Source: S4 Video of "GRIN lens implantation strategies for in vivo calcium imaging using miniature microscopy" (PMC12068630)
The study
A lab protocol giving step-by-step surgery for implanting gradient-index (GRIN) relay lenses in the mouse brain, so that neurons in different regions can be imaged with a head-mounted one-photon miniature microscope during free behaviour.

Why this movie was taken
It is the raw example recording for DP, which the authors list among the medial prefrontal subregions. The neurons carry a genetically encoded calcium indicator (GCaMP type, brighter when calcium rises; the exact construct is in a table not seen here). Imaging is with a UCLA Miniscope V4 through a relay lens 0.5 mm in diameter and 6.1 mm long. Surgery was at six to eight weeks of age, with about three weeks of recovery before baseplating, habituation and recording. Single greyscale panel, 600 by 600 pixels, raw fluorescence. One-photon imaging also collects out-of-focus background light, and cells near the lens edge can look distorted. Frame rate, scale and the animal's behaviour are not given; about half of the 1000 frames appear to be repeats.

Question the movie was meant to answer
Can the calcium activity of individual neurons be seen in DP through this thin lens, and what does the raw signal look like across the field of view and over time?

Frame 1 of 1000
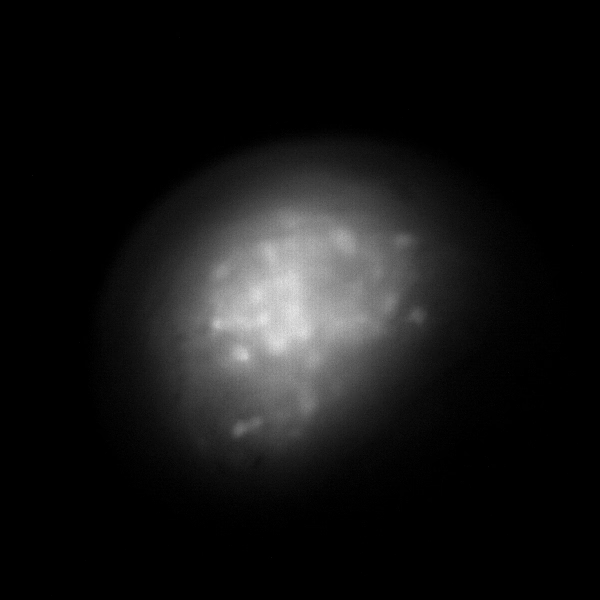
The dorsal peduncular cortex (DP), at the ventral end of the medial prefrontal cortex, holds excitatory pyramidal neurons and local inhibitory interneurons. In other work its outputs to the hypothalamus drive the sympathetic and heat-producing responses to psychological stress. When one of these neurons fires, voltage-gated channels let calcium into the soma and dendrites. GCaMP binds that calcium and brightens within tens to hundreds of milliseconds, then fades over roughly a second as pumps and buffers clear it, so the indicator reports spiking slowly and indirectly. The movie asks whether such transients can be assigned to single DP cells beneath the lens.

At this moment about a dozen compact spots, probably somata, stand out from a broad glow. Several are isolated, including one beside the brightest region, a pair well away from it and two near the periphery. The glow probably pools dendrites, axons and cells above and below focus, and in the brightest patch it merges neighbouring neurons so their borders are lost. Darker gaps could be vessels or poorly labelled tissue. A single frame cannot separate a firing neuron from one with high resting calcium, more indicator or better focus, so brightness here shows where labelled cells lie, and only later changes will show which are active.

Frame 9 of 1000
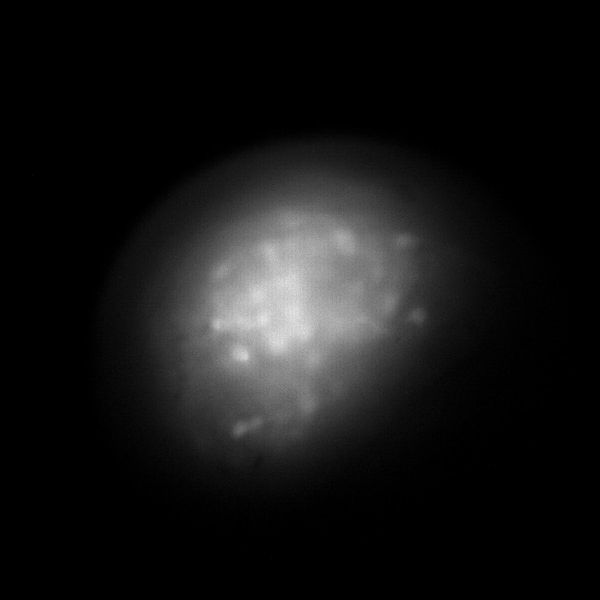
One DP neuron may already be raising its calcium while others clear theirs, although nothing is obvious by eye. Over these eight frames the isolated soma beside the brightest patch gains almost a tenth of its contrast with the haze, and the brighter member of the distant pair loses a little less than that. Most other cells do not change by more than the noise.

Opposite drifts in two cells are not what bleaching or a change in illumination would give, since both would act on the whole field. They fit slow calcium entry in one neuron and clearance after earlier firing in the other, but eight frames catch only a fragment of such a change, so neither can yet be called a transient. Single spikes could be lost in the out-of-focus light, and a cell lit by earlier spikes could still look steady. The cells keep their relative positions, so the tissue is stable beneath the lens over this interval and a rise confined to one soma can be credited to that neuron rather than to brain motion.

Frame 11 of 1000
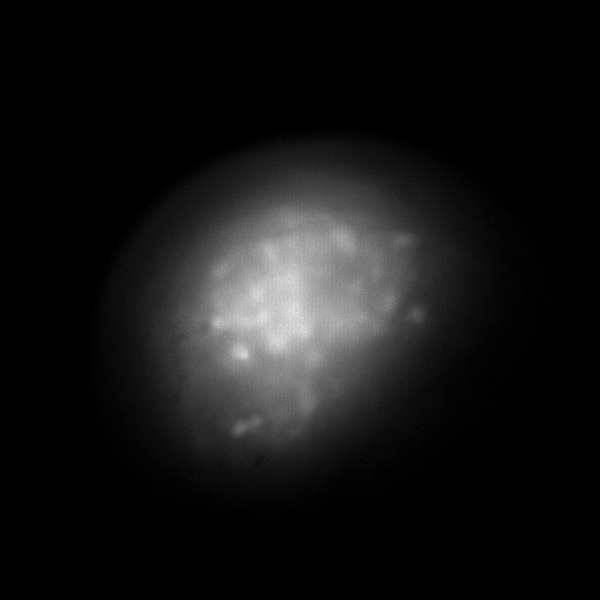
No DP neuron shows a calcium transient here. The isolated soma beside the brightest patch, the neighbouring cells and the distant pair keep much the same contrast, with no local rise that would report a burst of spikes.

What does change is position. Several somata move slightly in the same direction, by much less than a cell's width, while their spacing is nearly unchanged. Calcium entry would brighten individual cells, not displace them together, so the brain probably shifted a little against the lens or miniscope, perhaps with a breath, heartbeat or head movement; the frames cannot say which. This qualifies my earlier remark that the tissue is stable: small movements do occur, so a change at one soma's edge should count as activity only if it persists after this shared shift is removed.

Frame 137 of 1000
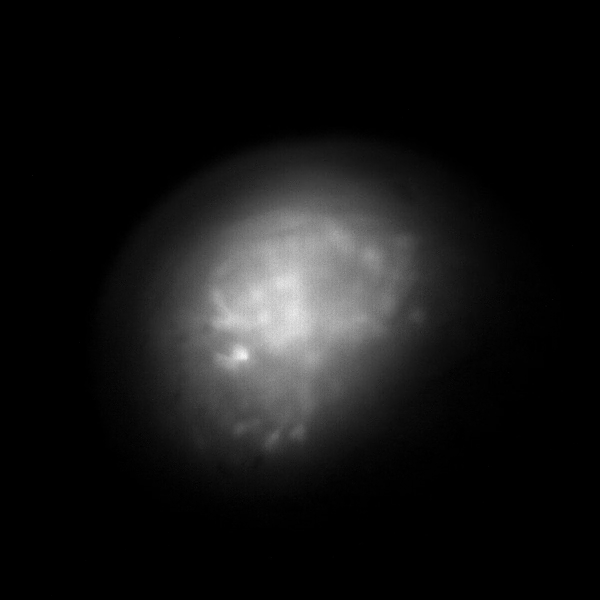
DP neurons are now raising and lowering their calcium at different times, the first clear single-cell activity here. The isolated soma leads, climbing from the outset to a peak near frame 100. A slanting structure at the patch margin, perhaps a proximal dendrite or an edge-distorted soma, rises alongside it, also peaks near frame 100 and has begun to fall. Two cells beside the distant pair and the neighbour touching the isolated soma follow, and a soma on the far side of the patch rises last.

Meanwhile about fifteen sites fade, including the distant pair, the outer peripheral cells and several patch somata. Many were already declining at the start, probably as pumps clear calcium from firing before or just as the recording began. Bleaching is unlikely to explain this, because the field's overall brightness does not fall.

The cells hold their positions, so sideways motion cannot explain these changes. A slow focus change could exchange some cells for others, but staggered onsets and opposite changes among neighbours favour spiking. The slow rises suggest repeated firing, though without a frame rate this is a guess. Several labelled neurons were hidden in dim tissue until their calcium rose.

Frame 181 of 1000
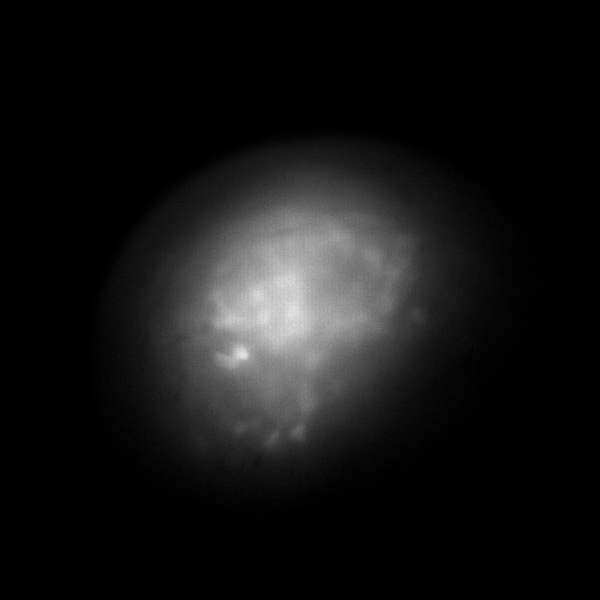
Calcium falls back in several DP neurons that had risen earlier, while others are still filling. The soma on the far side of the patch peaks just after the last note and then loses contrast. The slanting structure weakens and the isolated soma dims modestly. In the cluster around the distant pair one recently active cell fades, but its companion keeps climbing.

One new cell also switches on: a soma in the tissue between the patch and the distant cells brightens over about 20 frames, peaks near frame 165 and begins to ease. The neighbour touching the isolated soma rises a little further, peaks near frame 157 and then dims slightly.

The declines are gradual, as expected if firing slows or stops while pumps and exchangers clear calcium and GCaMP releases its bound ions. Bleaching or a slow focus drift should affect nearby cells more evenly, yet adjacent cells in the distant cluster move in opposite directions, so cell-specific firing and clearance is more likely. Cells that hold their signal may still be firing or may have high resting fluorescence; the raw signal cannot tell these apart.

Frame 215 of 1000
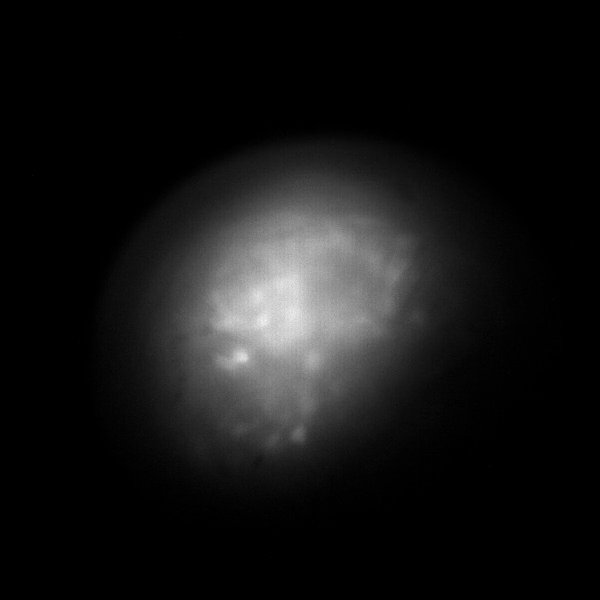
At least two more DP neurons now raise their calcium while others keep clearing theirs, so the active set is changing rather than the whole field going quiet. A soma just outside the bright patch, on the side toward the distant pair, emerges from the haze first and keeps building. Shortly after, a soma inside the patch, nearest the isolated soma, sharpens into a compact spot and stays bright. Both climb over many frames and neither has clearly decayed, so probably each is firing repeatedly, with calcium entering faster than it is cleared.

Meanwhile the slanting structure fades further, the neighbour touching the isolated soma now dims too, and one member of the distant pair weakens while the other holds. A small shared shift at the end cannot explain rises that began earlier, and another soma within the patch stays nearly steady, which argues against a focus change. The patch therefore hides separable neurons that appear only when active.

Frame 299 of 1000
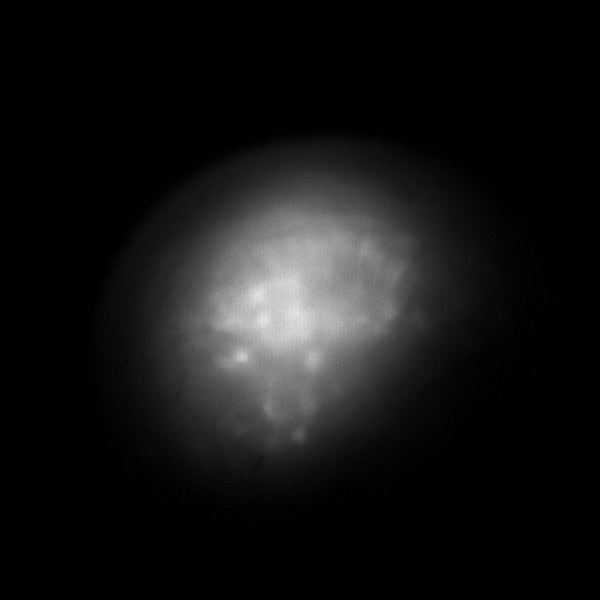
Activity is passing to another set of DP neurons, while cells that were rising at the last note peak and begin clearing calcium. The soma inside the patch nearest the isolated soma peaks near frame 245, then sinks back toward the haze. The soma just outside the patch peaks near frame 250 and gives up about a third of its rise, so its firing has probably slowed. The isolated soma, its touching neighbour and the distant cells fade gradually.

Two briefer transients fall within the interval: a cell near the patch's lateral margin peaks near frame 253, and a soma low in the patch roughly doubles its contrast, peaks near frame 277 and declines.

Between the patch and the distant pair, a curved structure builds throughout. It may be one side of a soma, since GCaMP usually stays out of the nucleus, or a dendrite. Later a compact spot appears toward the field's edge, beyond the darker zone beside the patch. Another soma in the patch gains contrast modestly as its neighbour fades. Bleaching cannot produce these rises; a slight focus change could contribute, but the staggered timing favours cell-specific firing.

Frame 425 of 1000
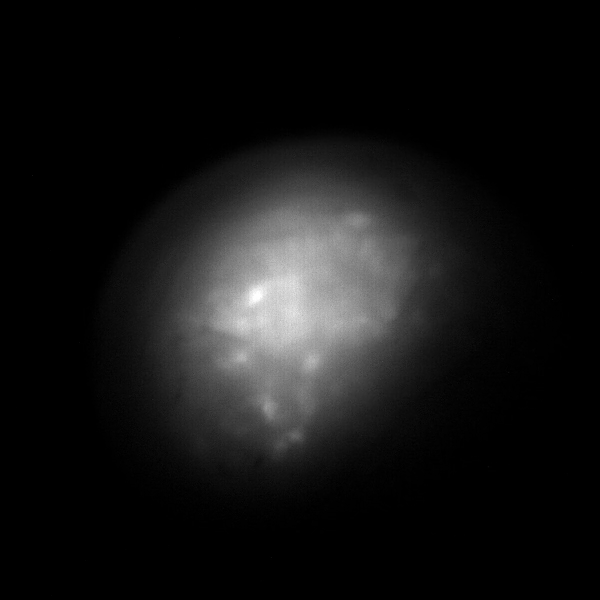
One DP neuron now dominates the field. The second soma inside the bright patch creeps upward at first, then climbs steeply from about midway and is still rising at the end, becoming the brightest object in the raw image. Part of that comes from the haze beneath it, since its contrast with its surroundings is smaller than the isolated soma reached earlier. So prolonged a rise probably means repeated firing.

Its patch neighbour and the isolated soma keep fading. Just outside the patch brightness rises again, but the gain is on the side away from the patch and peaks near frame 380, so a second, overlapping cell is more likely than renewed firing of the first. The compact spot beyond the darker zone peaks near frame 315 and declines, a transient. The soma between the patch and the distant cells rises for a second time, peaking near frame 330.

A broad spot at the patch's far outer margin builds through most of the interval, its blur suggesting a cell out of focus or distorted by the lens edge. The curved structure fills into a compact body, which favours a soma. A dim neighbour of the distant cells also builds steadily. Focus drift cannot easily explain such opposite changes in adjacent cells.

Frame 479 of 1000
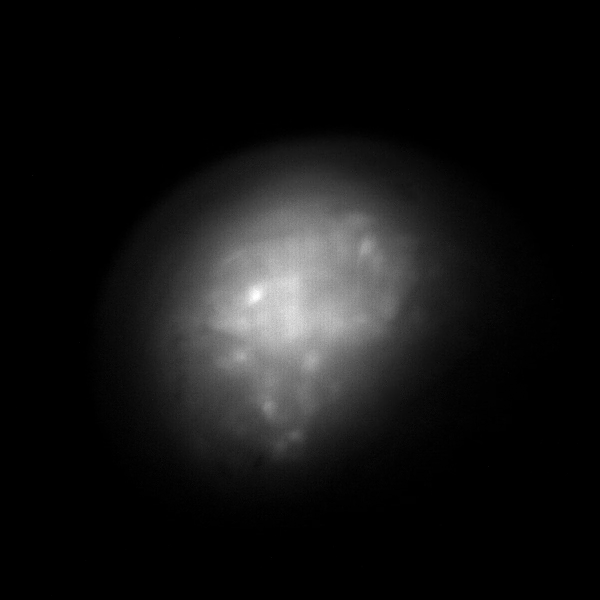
The dominant DP neuron reaches its peak near frame 465 and is just starting to clear calcium. Its core saturates the image through most of the interval, so the flat top is partly clipped and its true peak may be sharper. It remains the brightest cell.

A cell near the patch's far outer margin brightens from the start and stays bright. It lies exactly where the compact spot beyond the darker zone was active around frame 315, so the same neuron is probably firing again. The broad spot beside it loses nearly half of its rise. Both are visible together at fixed positions mid-interval, so this is not one cell moving, although a focus change at the lens edge could contribute. A second, smaller transient appears next to the newly active cell and peaks near frame 463.

The soma just outside the patch and the formerly curved soma lose contrast, and the distant cells also begin to fade. A faint arc gains contrast at the margin beyond the dominant cell; it could be a neurite or part of an out-of-focus soma.

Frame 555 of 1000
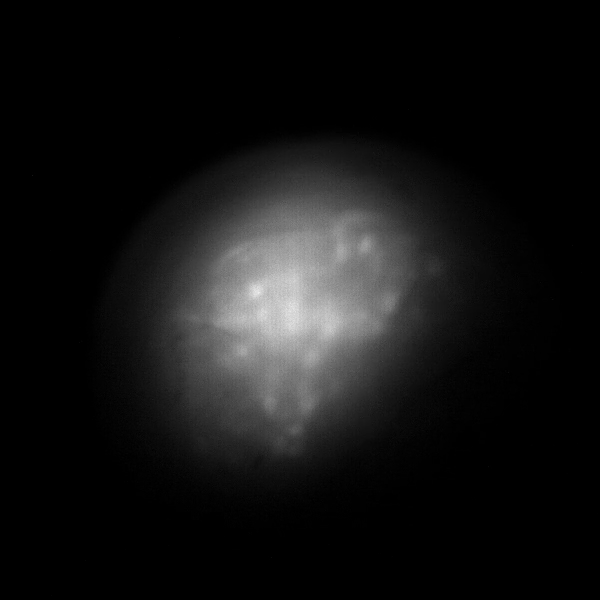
Calcium clears steadily from the dominant DP neuron while cells around and beyond the patch take over. A cell at the patch's lateral margin roughly doubles its contrast and persists. The soma between the patch and the distant cells rises for a third time, peaks near frame 541 and begins to ease, so one neuron is firing in separate episodes. One distant neighbour meanwhile loses contrast. Later, a cell rises beside the recently active outer-margin neuron, which peaks near frame 519 and then weakens, and a faint spot near the field's edge regains brightness. A broad glow on the patch's flank builds slowly and condenses into a soma-like spot.

Beneath the dominant soma, at the site of the patch soma that peaked near frame 245, a spot starts to recover about twenty frames before the tissue moves. At the end the field shifts by less than a cell's width and fine detail sharpens, including a thin line that may be a neurite or a vessel edge. The shift probably makes the spot clearer, but its earlier start suggests some real calcium entry. The other staggered rises also began before the shift.

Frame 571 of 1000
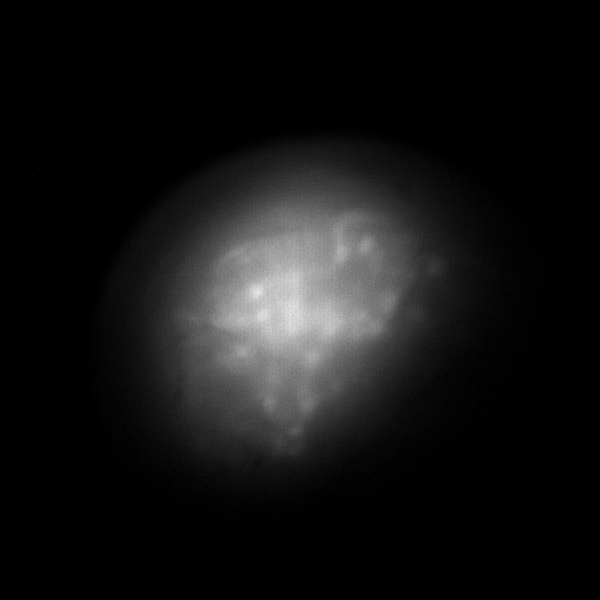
The neuron beneath the dominant DP soma is now probably firing. Its calcium signal builds from a faint spot into a compact body, most clearly in the second half of the interval, while the dominant soma stays bright with little further decline. The field had already moved before this interval and stays near its new position, so the continued rise, with no matching gain in the dominant soma beside it, makes activity more likely than focus alone.

An elongated cell well outside the patch also brightens gradually, while the compact soma next to it dims slightly. A cell at the far end of the patch, opposite the dominant soma, begins to gain contrast. The soma-like spot on the patch's flank spreads back into the haze, and the lateral-margin cell loses contrast, as expected if calcium is being cleared from both. Because their edges also soften, a slight focus change may contribute to these losses. The faint cell near the field's edge gains a little contrast, too weakly to call a transient.

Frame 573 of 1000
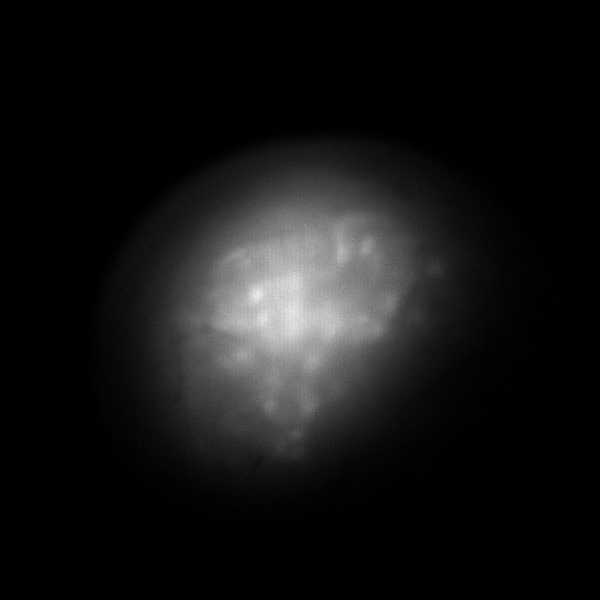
No DP neuron shows a convincing new calcium transient; instead, the tissue moves beneath the lens. The dominant soma, the neuron beneath it, the distant cells and the peripheral somata all shift the same way within two frames, by less than a cell's width. Cells around the bright patch move about twice as far as those at the far outer margin, so a small tilt or change in depth is probable, perhaps from a head movement or pulsation, although the mouse's behaviour is unknown.

Some detail changes with the shift: outlines near the outer-margin cells alter slightly and a streak along the patch's opposite edge becomes a little clearer. Such abrupt, simultaneous changes fit altered focus better than several neurons firing and clearing calcium at once. The neuron beneath the dominant soma may look a little more diffuse, but once the shared shift is removed its contrast simply continues its gradual rise across the jump, with no step. That is what calcium building in one cell should do and what a focus artefact should not. The dominant soma stays bright, with no resolvable calcium decay.

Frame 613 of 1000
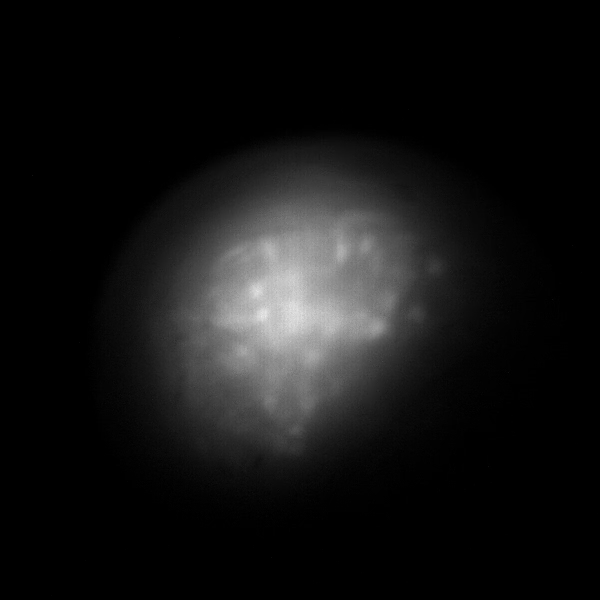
Several DP neurons are raising their calcium while the dominant soma keeps clearing its own, so activity is again passing between cells. The neuron beneath the dominant soma brightens steadily and ends nearly as prominent as its neighbour; a gradual rise in one cell beside a decline in the next makes firing the likely cause.

Two more cells climb strongly over the same period. One emerges from the haze at the patch's margin, beside the end of the streak, where a spot had been visible at the start of the recording, so this may be the same neuron active again. The other builds at the far end of the patch, opposite the dominant soma. A faint cell across the darker zone nearly doubles its contrast. Meanwhile the elongated cell outside the patch peaks near frame 595 and begins to ease as the compact soma next to it fades, and the soma between the patch and the distant cells clears calcium.

The field shifts slightly at the end, which may sharpen some cells, but the main rises began earlier. Their overlap in time could reflect shared input, though one episode cannot show this.

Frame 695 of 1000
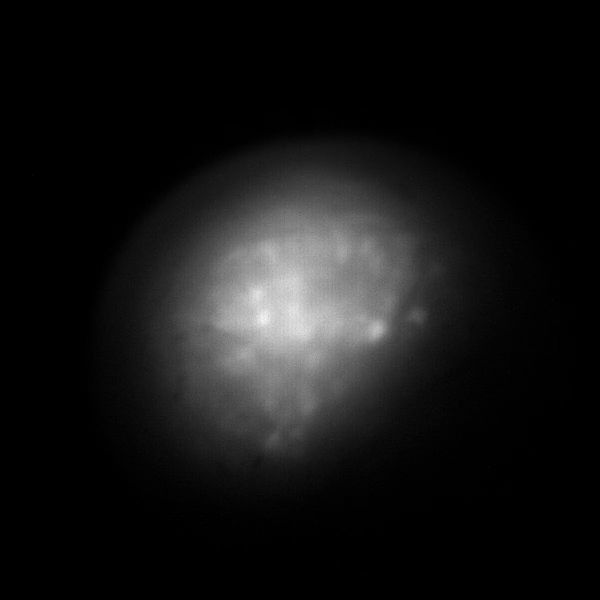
Calcium keeps rising in three DP neurons while many others clear theirs. The soma at the far end of the patch builds steadily and becomes one of the brightest cells. The faint cell across the darker zone follows, forming a distinct spot. The neuron beneath the dominant soma pauses, then climbs in the second half and overtakes that soma as it fades. Such prolonged rises probably reflect repeated firing.

The cell at the patch's margin beside the streak peaks near frame 635 and then loses about a third of its contrast, so its firing episode has probably ended. The elongated cell and its compact neighbour sink toward the haze, as does the outermost peripheral cell. At the narrow end of the labelled field, a cell that was active around frame 137 builds again from early in the interval, beside a spot that is fading. Late on, a soma low in the patch brightens strongly at the site that was active near frame 277.

The field shifts slightly during the interval, and softening suggests that focus contributes to some losses. The main rises span these shifts, however, and nearby cells change oppositely, favouring cell-specific activity.

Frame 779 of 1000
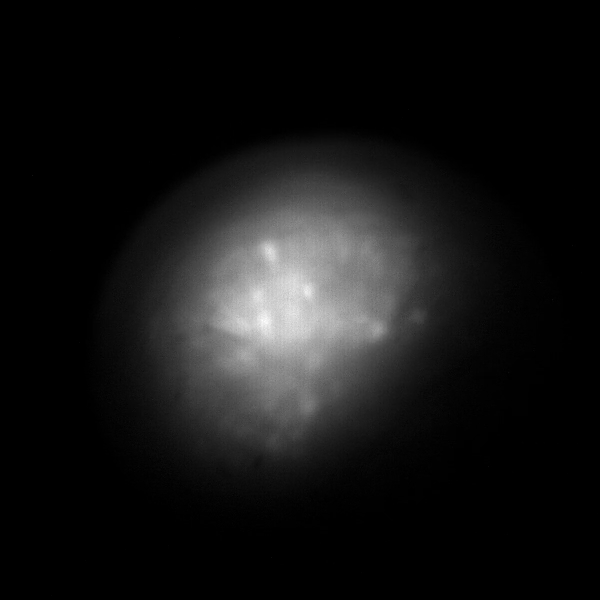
Two DP neurons switch on almost together while the cells that led the last interval start to clear calcium. One is the cell at the patch's margin beside the streak, which had risen and partly fallen within the last interval: from about frame 717 it fires again and builds into a bright, slightly elongated body, perhaps a soma with its proximal dendrite. The other emerges from haze at the patch's opposite flank, starting near frame 710, and becomes a compact bright spot. Neither has decayed, so both are probably still firing.

The soma at the patch's far end dims, as do the cell across the darker zone and the low patch soma, so calcium removal now probably outpaces entry. The lower neuron stays bright, and brightness also grows on its side away from the dominant soma, perhaps an overlapping cell. From about frame 750 a diffuse body beside it doubles its contrast, a sustained rise. The soma between the patch and the distant cells peaks near frame 720, dips and rises again.

Small shared shifts recur, but the separate onsets, each sustained across those shifts, favour cell-specific firing.

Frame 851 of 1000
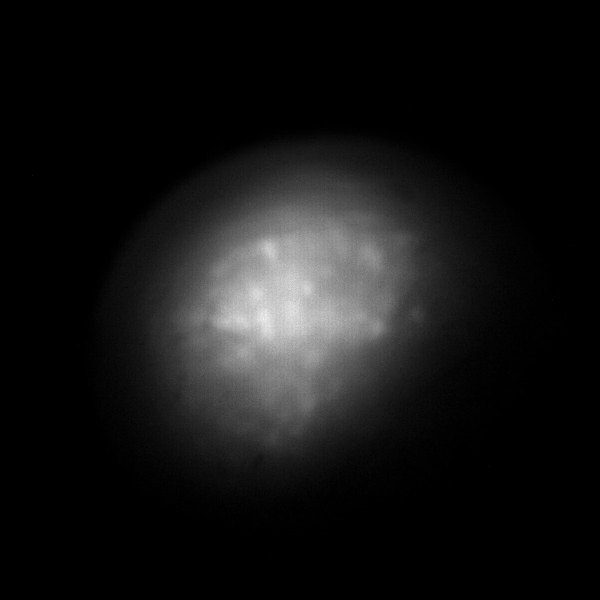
Calcium is now clearing from the two DP neurons that had just switched on, while cells near the edges of the labelled field start to rise. The compact neuron on the patch's flank peaks near frame 795, then falls steadily. The elongated body peaks near frame 810 and fades more slowly; these different time courses fit independent firing.

The lower neuron dims, but the signal on its side away from the dominant soma falls much less, so the pair looks stretched; an overlapping second cell is more likely than a dendrite, which would probably follow its soma. The dominant soma changes little, while the far-end soma, the cell across the darker zone and the soma between the patch and the distant cells fade.

At the patch's outer edge beyond the dominant soma, a spot builds to about three times its starting contrast, and a peripheral cell on the opposite side brightens and begins to ease. Late on, an oval body brightens beyond the flank neuron. It has the same place and outline as the far-side soma active around frame 140, so that neuron is probably firing again. A focus change could contribute to general softening, but not easily to such separate onsets.

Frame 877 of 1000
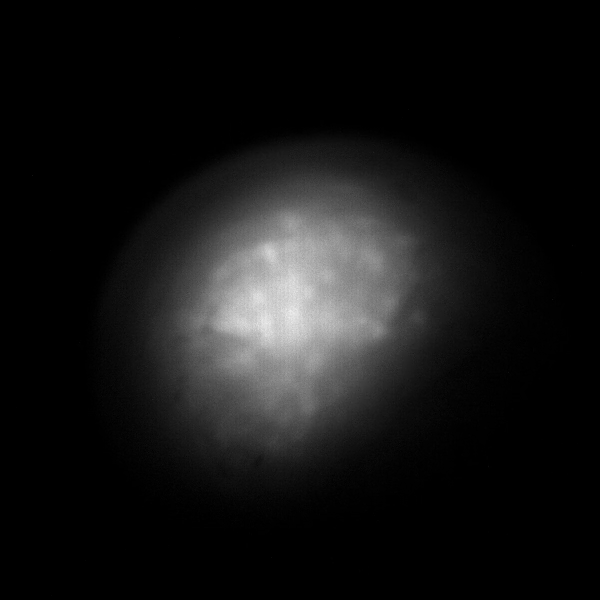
Calcium activity is passing to more DP neurons as several recently active cells clear theirs. The clearest new cell appears at the labelled field's outer margin, beyond the elongated body: from about frame 855 it triples its contrast and is still rising at the end, its blur suggesting a soma out of focus or distorted by the lens edge. A weaker one emerges in the dimmer tissue between the flank neuron and the oval body, growing from a faint patch into a rounded spot. A third begins to rise on the patch's opposite side, beside the soma just outside it.

The flank neuron sinks further toward the haze and the lower neuron loses its outline, while the elongated body dims but stays distinct. The oval body reaches its peak early and then starts to clear, as a calcium transient should.

The field shifts slightly over the last few frames and the patch softens, so focus probably contributes to the late losses. The rises began before that shift, however, and are confined to single sites, which makes firing the better explanation for the margin cell; the weaker two remain less certain.

